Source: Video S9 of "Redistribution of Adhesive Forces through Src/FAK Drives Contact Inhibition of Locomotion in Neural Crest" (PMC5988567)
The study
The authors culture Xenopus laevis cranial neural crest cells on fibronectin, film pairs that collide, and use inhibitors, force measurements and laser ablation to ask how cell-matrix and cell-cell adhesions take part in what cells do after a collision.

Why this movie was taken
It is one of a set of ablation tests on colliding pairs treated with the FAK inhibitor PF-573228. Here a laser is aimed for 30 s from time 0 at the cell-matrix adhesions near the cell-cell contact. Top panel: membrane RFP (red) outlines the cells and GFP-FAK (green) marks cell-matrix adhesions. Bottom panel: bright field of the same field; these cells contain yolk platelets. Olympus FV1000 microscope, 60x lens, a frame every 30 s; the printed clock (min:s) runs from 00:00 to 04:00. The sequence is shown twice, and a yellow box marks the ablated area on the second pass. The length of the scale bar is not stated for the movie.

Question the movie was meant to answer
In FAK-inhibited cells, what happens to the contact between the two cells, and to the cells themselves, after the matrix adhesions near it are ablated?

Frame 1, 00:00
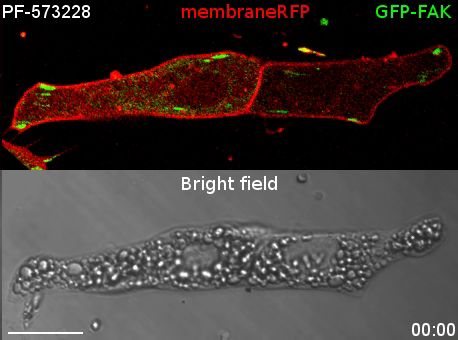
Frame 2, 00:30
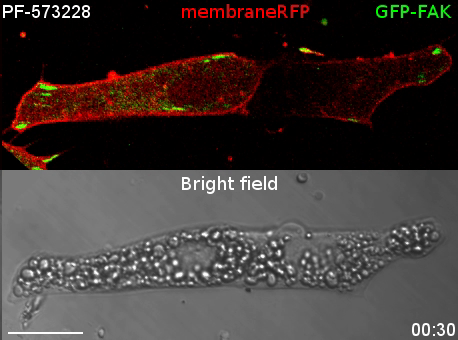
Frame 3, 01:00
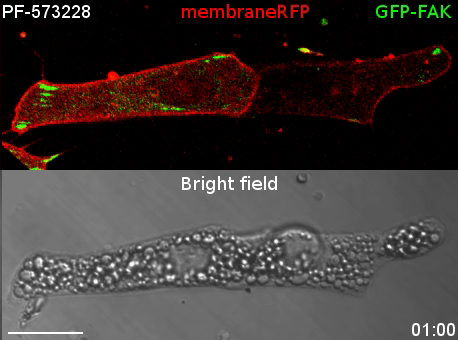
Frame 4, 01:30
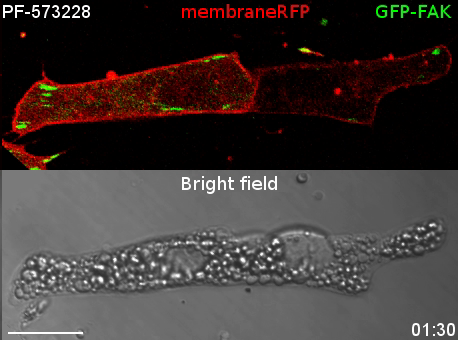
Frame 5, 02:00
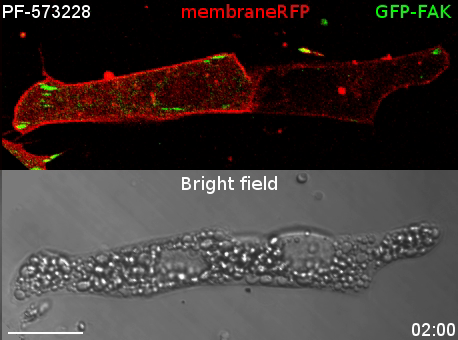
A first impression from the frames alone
A membrane bead on the unstruck partner drifts away from the contact and speeds up at 02:00-02:30, as its yolk platelets leave the neck. Seen: the bead hardly moves until about 01:30. It then travels along the cell edge toward the far end in every frame, with its largest steps around 02:00-03:00, for a total of roughly a third of the scale bar by eye. The upper plaque near the contact and the far plaques stay in place, so this is not stage drift. Platelets in the neck move the other way, toward the cell body. Known: beads and surface blebs can report cortical flow. Inference: the cortex may converge on the neck, where the platelets clear, as in a contractile constriction, while cytoplasm is squeezed out. If the far end were becoming a new leading edge, cortical flow toward the contact would be expected, so this direction argues against simple repolarisation in that time. The bead could instead be a loosely attached vesicle sliding along the edge.

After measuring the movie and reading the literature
Surface bead slides toward a platelet-free zone
In one pair of touching neural crest cells, after a laser hit one cell, a single bead on the surface of the other slid about a third of a scale bar away from the contact toward a zone that was losing yolk platelets; whether the laser caused this, and what force moved the bead, could not be tested.

What could not be tested comes first. There is no actin or myosin label, no frame before ablation, and no second ablated pair of this kind. The data cannot show that cortex flows, or that the laser caused anything.

The bead itself really moves (n = 1 bead in 1 cell). The laser box lies on the right cell, so the bead belongs to the unstruck left cell. It lingers until about 01:30, then travels along the upper flank toward the far end, with its largest steps at 02:00-03:00, covering 23.7 px or 0.32 of the scale bar. Debris, plaques and the far cell edge stay within about 2 px and the contact within a few pixels. Drift is excluded.

The counter-movement of platelets is measured in 1 of 8 intervals. At 02:00-02:30 they move 3-6 px toward the contact while the bead moves 4.6 px away. Elsewhere the field is mixed, and in the first minute it is mostly in the bead's direction. The clearing of the zone is plain: texture falls to less than half.

One further marker favours convergence. A filament root beyond the zone, on the same flank, moves inward by about 11 px while the plaque beneath it stays still. Bead and root thus close on the zone from both sides. Against this, their steps are not synchronous (r=-0.06), and the membrane outline at the supposed neck does not narrow, at 36-43 px throughout. The neck is a platelet pattern; a contractile waist is contradicted at the imaged plane. Thinning in height is untested.

The other movies weaken specificity. Of 7 usable flank markers, 3 move outward and 4 toward the contact; two of the outward ones are in S8, where the cell-cell contact and not the matrix adhesions was ablated, though their tracks are noisy and the cell shifts too. A necked far end exists before the laser in S2.

The paper shows this pair in Fig 7I and plots contact length only. The text searches found no surface or platelet analysis; supplementary figure images were not viewed. The nearest opened paper describes beads carried inward by lamellipodial actin flow; Dictyostelium beads that stay still over a flowing cortex warn against reading a bead as cortex.

Verdict: observation confirmed, interpretation partly supported. Local surface convergence leads at about 45%, a loosely sliding bead or bleb follows at about 33%. Labelled myosin, many bound beads, faster frames, z-stacks and pre-ablation frames would decide.

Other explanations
Loose bead, travelling bleb or vesicle sliding independently of the cortex (about 33%). For: one bead, root out of step, S8 beads moving both ways along flanks, no consistent shift elsewhere on the flank. Against: steady one-way motion without reversal.
Shape change dragging surface features (about 15%). For: width at x=120 rises from 43 to 54 px while the bead moves, filament base becomes tent-like. Against: platelets go the other way at 02:00-02:30; plaques and far edge fixed.
Pair-wide leftward shift as the struck cell's far end withdraws (about 5%). For: its bright-field tip goes from 442 to 403 px (frame 3 mis-segmented) and its 2 flank beads move left 7 and 17 px. Against: contact and near-contact plaque barely move; the bead's speed peaks late.
Drift, focus or repeated-frame artefact (<2%): excluded by static dots and plaques.
Ordinary retrograde flow from a new far leading edge: direction wrong, far edge static. The argument against simple repolarisation holds only if the bead reports cortex, which is untested.

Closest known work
Nearest opened: PMC5299216 (passages), beads on fibroblast lamellipodia carried by retrograde actin flow toward the nucleus (example 87.5 nm/s, about 5 um/min). Same: a surface bead as possible flow reporter, similar order of speed. Differs: inward from the edge; here outward. Left as new: only the outward direction toward a clearing zone in one unstruck neural crest partner.
PMC4398973 (passages opened): actin networks of colliding Drosophila hemocytes couple; flows change in both partners; laser release moves the cell body away. Differs: labelled actin, no FAK inhibitor, no far convergence zone.
PMC12849310 (passages opened): in detached Dictyostelium surface beads show no net movement despite cortical flow; a warning against reading beads as cortex.
PMC5988567 (source, passages opened): same movie, contact length only.
PMC6063732, PMC6264906 (abstracts only): cortical flow in a cytokinetic ring; cytoplasmic flow set by cortical contraction. PMC4552721 (abstract only): force repolarisation in neural crest CIL.

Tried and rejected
Drift rejected with static dots and plaques. Narrowing of the membrane outline looked for, not found. Step-for-step synchrony of bead and filament root tested, not found (r=-0.06). Flank-texture tracking gave consistent values only at the bead, so flow elsewhere is neither shown nor excluded. Platelet displacement trusted only for 02:00-02:30. Internal RFP trackers jumped; automatic bright-field bead tracking failed late; RFP right-tip measure saturated at the image edge; S7 PF-pair tracks jumped; all discarded. My first draft left out the two outward S8 beads and called the direction unusual; that is withdrawn. Eight literature searches found no report of this motion, limited to PubMed Central titles and abstracts.

